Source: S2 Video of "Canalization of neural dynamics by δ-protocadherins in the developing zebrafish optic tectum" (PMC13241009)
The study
The authors show moving sinusoidal gratings to 6-days-post-fertilization zebrafish larvae, wild type or mutant for the cell adhesion genes pcdh19 or pcdh17, and record neural activity in the optic tectum by in vivo two-photon calcium imaging.

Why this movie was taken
It is the example recording from a pcdh19Δprom mutant, a deletion of about 4 kb that removes the promoter and start codon. Neurons express nuclear-localized H2B-GCaMP8s (grayscale, brighter when calcium rises). The larva is unanaesthetised, embedded dorsal side up in agarose. One plane of a 7-plane stack (10 µm spacing) is shown, at 1 s intervals for 735 s, motion corrected and contrast adjusted. Each grating moves for 5 s, followed by 10 s of gray; 12 directions at 30° steps, the set given three times with 50 s between sets. Stimuli go to the right eye and the left hemi-tectum is analysed; in the companion wild type video these are top and bottom, presumably also here. No clock, stimulus marker or scale bar is visible in the frames seen; many successive frames may be duplicates.

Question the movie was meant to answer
What calcium activity occurs in tectal neurons of this mutant during visual stimulation, where, and how does it change over time?

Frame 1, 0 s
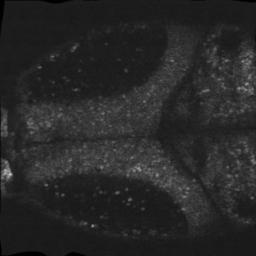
The optic tectum, the main visual centre of the larval fish brain, is about to be tested with moving gratings. Retinal ganglion cell axons from the right eye cross the midline and end in the left tectal neuropil, where they excite dendrites of periventricular neurons, many of them tuned to motion direction. Firing lets calcium into the cell, and the rise reaches the nucleus, where H2B-GCaMP8s reports it, generally more slowly than a cytoplasmic sensor would. Pcdh19 is an adhesion protein, so the experiment asks whether tectal circuits built without it still respond normally.

Both tectal lobes look intact: densely packed nuclei flank the midline and curve outward at the caudal end, around neuropils that are dark because axons and dendrites lack nuclear sensor. The few nuclei in and along the outer rim of the neuropil are probably scattered and superficial interneurons. Hindbrain, probably including cerebellum, lies caudally.

Most tectal nuclei are dim, suggesting low calcium. A caudal cluster beside the left neuropil is brighter, as are some rostral nuclei on the right and many hindbrain nuclei. These cells may be active or may simply express more sensor; one frame cannot separate the two, or link brightness to a stimulus.

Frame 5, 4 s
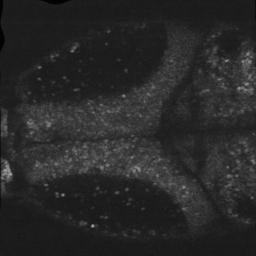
Neurons through the rostral and middle left tectum have probably begun to fire together. Across that part of the periventricular layer, from the midline to the neuropil edge, many nuclei brighten by 2 s and more by 4 s, lifting the layer's signal by roughly a sixth. A gradual climb is expected when calcium must reach a nuclear sensor. The right rostral and middle layer brightens too, but only about half as much, so the rise is left-biased rather than one-sided. Crossed axons from the stimulated right eye would favour the left, but the climb starts with the first frame, so light from the scan or screen, a spontaneous burst, or tissue settling into focus could each contribute.

The response is regional: nuclei farther caudal on the left are unchanged or slightly dimmer. The caudal cluster noted earlier stays bright, so it is not part of this rise and may simply express more sensor. Several isolated neuropil nuclei fade or appear on both sides, perhaps from a slight focus shift, which could also explain some of the caudal dimming. So far, the mutant tectum can at least recruit many neurons at once.

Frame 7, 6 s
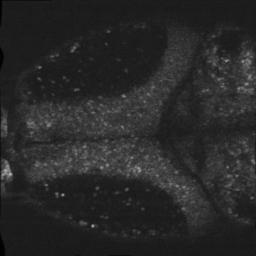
The rostral and middle left tectum is still active, with its nuclei about as bright as at 4 s. This fits firing that has continued or only just stopped, because H2B-GCaMP8s reports calcium that clears slowly from the nucleus, so a plateau does not prove ongoing spikes. The right layer stays dimmer and changes little, apart from a few single nuclei, so the activity is still mostly one-sided.

Farther caudal, where the left layer bends around the neuropil, a band of nuclei along the neuropil edge now stands out. Later-recruited neurons could explain this, perhaps serving another part of the visual field, since the retina maps along the tectum's rostrocaudal axis. However, nuclei at 4 s were smeared and curved, and are rounder now, so the awake larva probably moved, and part of this caudal gain may be restored focus.

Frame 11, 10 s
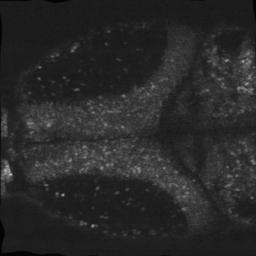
The left tectal population is still holding its calcium up at 10 s, about eight seconds after the rise began. Nuclei in the rostral and middle periventricular layer stay brighter than those across the midline, with small groups near the neuropil edge and deeper in the layer standing out from dimmer neighbours. That unevenness could reflect different direction tuning or firing strength, but also unequal sensor expression. If a 5 s grating triggered the rise, it would probably have ended by now, leaving slow nuclear calcium clearance or continued firing to sustain the signal; without a stimulus marker, neither can be chosen.

The caudal band along the left neuropil has not built into a lasting rise: its nuclei look less distinct after 6 s and are softer, partly smeared, at 10 s. This weakens the earlier idea of late recruitment and favours movement or focus, since right-side nuclei also smear. The right rostral and middle layer keeps its smaller gain, roughly half that on the left, so both lobes carry some of this early rise.

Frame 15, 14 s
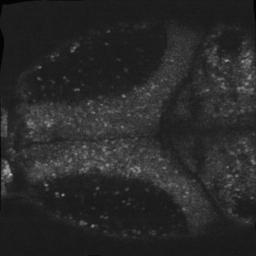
The left tectal population is still gaining calcium at 14 s rather than clearing it. After a level stretch from about 8 to 12 s, the rostral and middle periventricular layer steps up again, to between a fifth and a third above its starting level, so some neurons have probably fired again or new ones have joined. A second step argues against one brief burst that is simply decaying through slow nuclear clearance.

The gain reaches the rostral tip, beside the neuropil, where a patch of nuclei is brighter at 14 s than at 11 s. These cells may have been recruited late, perhaps because they serve a different part of the visual field, or may be firing spontaneously. The right rostral tip brightens at the same moment by a smaller amount, so a focus shift or input common to both lobes could account for part of it. The caudal arm and the bend show no new rise.

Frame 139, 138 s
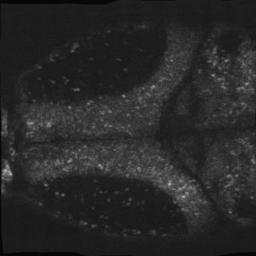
The left tectum now fires in a regular rhythm, and its activity has moved from the rostral and middle layer to the caudal end. At about 16 s neurons at the bend around the caudal neuropil brightened abruptly, two nuclei near the neuropil edge staying brightest for about a minute. From about 34 s the bend has risen roughly every 15 s and sagged between, the spacing of the gratings, so the right eye is probably driving it. Rostral and middle neurons lost their early calcium by about 100 s. One rise, near 110 to 117 s, also recruits the right caudal layer, so the activity is left-biased rather than exclusively left.

The caudal arm takes part in that rise, dips near 124 s, then climbs again to 138 s, where it is about a third brighter than at 14 s. Individual nuclei differ: one peaks around 115 to 125 s, another stands out from 134 s. Direction tuning or position on the retinal map could explain this. The right arm has gained much less, so focus is unlikely to be the main cause.

The cluster at the neuropil edge, which I had attributed to high sensor expression, brightens further at 100 to 125 s and then fades by 138 s, so much of its signal was calcium.

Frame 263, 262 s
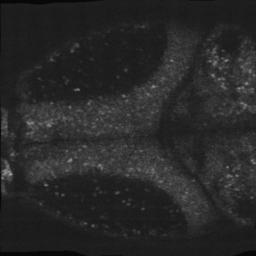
The left tectum has fallen quiet after more than a minute of continued rhythmic firing. Between 138 and about 235 s the bend kept rising roughly every 15 s, more weakly than before 120 s, with its largest rise near 205 s. The caudal arm lost its strong signal by about 165 s. The right caudal layer had rises of its own between about 176 and 206 s, so neurons on that side can also be active.

The bend reaches a last small peak near 244 to 248 s, then declines without another rise through 262 s, leaving the two lobes nearly matched in brightness. Nuclei along the neuropil edge at the bend are the last to stand out and soften by 260 to 262 s, as expected for slow nuclear clearance, though tissue movement could also soften them. The right caudal arm changes much less over these seconds, so focus alone is unlikely to explain the loss. A few rostral nuclei stay bright throughout; the steadiest of them probably carries more sensor.

Loss of a rhythm this regular fits the pause between stimulus sets, when the right eye sees no grating. Quiet here therefore does not show that the mutant fails to respond.

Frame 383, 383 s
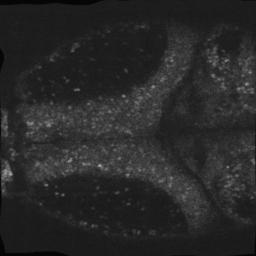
The left tectum has resumed rhythmic firing, and a small rise is clearing at 383 s. The quiet ended just after 262 s, when the bend brightened by 264 s and then again roughly every 15 s. The first two rises, near 264 and 280 s, are confined to a compact patch of left bend neurons and light the same two nuclei near the neuropil edge that were brightest at 20 to 60 s. The largest rise, near 340 to 343 s, spreads across the left bend and also into the right caudal layer. A bilateral rise could come from light reaching the left eye, which has produced same-side tectal responses in another larval study (PMC6441171), or from connections between the lobes.

The rise at 369 to 376 s is among the weakest: the bend and caudal arm brighten modestly, the middle layer barely changes, and the signal is back to its starting level by about 383 s. Different strengths at different rises are expected if neurons prefer particular grating directions.

One nucleus near the neuropil edge farther rostral, and a small group by it, stay bright after their neighbours dim; they may fire longer or carry more sensor. These mutant neurons can be engaged repeatedly, though the movie alone cannot show whether their tuning is normal.

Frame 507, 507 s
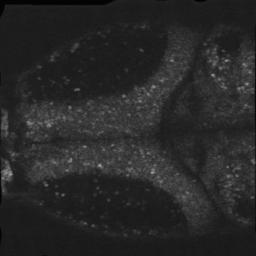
Neurons at the left bend have fired together again after the deepest quiet so far. From 384 s they went on rising roughly every 15 s, strongly near 390 s, when the caudal arm joined, and near 430 to 436 s, and weakly by 460 s. From about 475 to 493 s they were silent and the left layer fell to its dimmest level. They then brighten within two seconds, are high at 495 to 497 s, and fade to a modest residue by 507 s. The right layer shows no matching wave, so a focus change is unlikely to explain it.

This restart comes about 230 s after the one near 264 s and fills the same compact patch. Twelve 15 s cycles plus a 50 s pause also make 230 s, so the stimulus program probably sets its timing. Whether this particular rise answers a grating is less certain, since no marker shows when the pause ends.

One nucleus near the neuropil edge at the bend stands out from 500 s and stays bright at 507 s as its neighbours dim. It is the cell that stayed bright after both earlier restarts, so its longer firing is a repeated property.

The isolated nucleus farther rostral, dim at the start, brightened between about 95 and 130 s and has stayed bright since. Sustained firing or slow tissue drift explains that better than fixed high expression.

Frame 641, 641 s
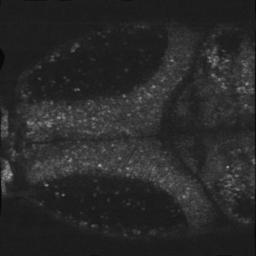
Neurons at the left bend have fired together once more, and their calcium is now falling. Since 507 s they have risen about every 15 s, most strongly near 555 and 572 s. The rise near 572 s spreads caudally and into the right layer, as those near 112 and 342 s did, about 230 s apart. Such a recurrence would be hard to obtain by chance, and suggests that one item in the stimulus set drives this pattern each time. The bend nucleus that outlasted its neighbours at 507 s peaked near 517 s and has since faded, confirming that its signal was transient calcium.

The latest rise is moderate. Bend neurons are dim at 627 s, brighten by 629 s and are brightest at 631 to 633 s; the signal eases by 637 s and is near its starting level soon after, so recruitment is fast and nuclear clearance slower. The middle layer changes little, and the right layer shows no matching wave, which favours drive from the right eye over a focus change.

The isolated bright nucleus farther rostral persists without following the rhythm. Repeated recruitment late in the recording shows that these mutant neurons remain excitable as a population.

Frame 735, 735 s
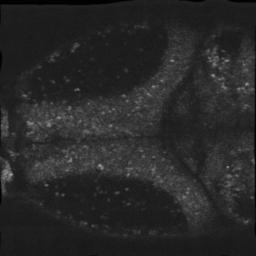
The left tectum is quiet as the recording ends. Its bend neurons kept rising roughly every 15 s, near 645, 660 and 675 s, and a last sharp rise at about 694 s took in the middle layer, bend and caudal arm together, with little change on the right. Calcium then cleared to the level of the earlier silence by about 705 s, and the bend shows no further shared rise to 735 s. One nucleus far along the caudal arm, not evident at 641 s, brightens from about 685 s, stays bright until 733 s and then softens. It may report isolated firing, but nuclei elsewhere also lose some definition at 735 s, so tissue movement is as likely.

The rhythm now spans nearly the whole recording, from about 34 to 694 s, broken by silences near 250 to 262 s and 475 to 493 s, and its stronger rises recur about 230 s apart. This makes stimulus-driven firing much more likely than spontaneous bursts. The other larvae recorded with this protocol, including the wild type, fall quiet at the same time, so the final quiet probably reflects the end of stimulation rather than neuronal failure. Whether direction tuning is normal remains unresolved.

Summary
Retinal axons from the right eye excite left tectal neurons, and H2B-GCaMP8s reports the resulting calcium as it enters and slowly leaves the nucleus. The left rostral and middle layer climbs from the first frames and is still gaining at 14 s, with a rise about half as large on the right. Bend neurons join abruptly near 16 s. From about 34 s the left bend rises roughly every 15 s, within a few seconds each time, and falls more slowly. This rhythm pauses near 250–262 s and 475–493 s and ends after a last rise near 694 s, leaving the layer quiet from about 705 s.

The pattern repeats after about 230 s, the length of twelve 15 s cycles plus one 50 s pause, so most of this firing is probably stimulus-driven. The 2–16 s activity precedes the rhythm. Two other mutant larvae also rise near 15–16 s, so a common event, such as the display turning on, is likelier than chance for that step.

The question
The movie answers this largely. Neurons of this mutant produce repeated, left-biased population rises at about the grating interval, strongest and most repeatable at the caudal bend, weaker in the middle layer and weakest rostrally. The set of cells changes: a compact bend patch near 34, 264 and 494 s; bend, caudal arm and right caudal layer near 112, 342 and 572 s; the caudal arm alone at 126–140 s. Nearly all brighter bend nuclei repeat their time course from one 230 s cycle to the next. Wild-type and other mutant larvae show similar left-sided 15 s rhythms.

Without a stimulus marker, I infer the link to gratings from timing. Movement and focus drift affect single cells, and one plane of one mutant cannot show whether tuning, response size or cell numbers differ from wild type.

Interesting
1. Bend rises differ in size within a cycle, and the same ones are strong each time, near 112, 342 and 572 s and near 204, 434 and 664 s. If each set uses one direction order, this is population direction preference. Confidence is high for the repeat and moderate for the cause, since the order is unknown. Aligning single-cell traces to the stimulus log would test it.

2. This larva shows about fourteen rises per 230 s cycle, whereas the wild-type recording shows twelve, beginning near 65, 295 and 526 s. The two extra rises (34 and 49 s, 264 and 280 s, 494 and 510 s) are confined mainly to the bend and also occur in the other two mutants. They may answer a screen change in the pause or a different stimulus program, or may reflect genotype. Confidence is low. The stimulus log and more wild-type siblings would decide.

3. The right caudal layer joins the strongest left rise near 112, 342 and, more weakly, 572 s. Light reflected to the left eye, which caused same-side responses in another study (PMC6441171), or connections between the lobes could explain it. Confidence is moderate that it is real and low for the cause. Covering the left eye would test it.

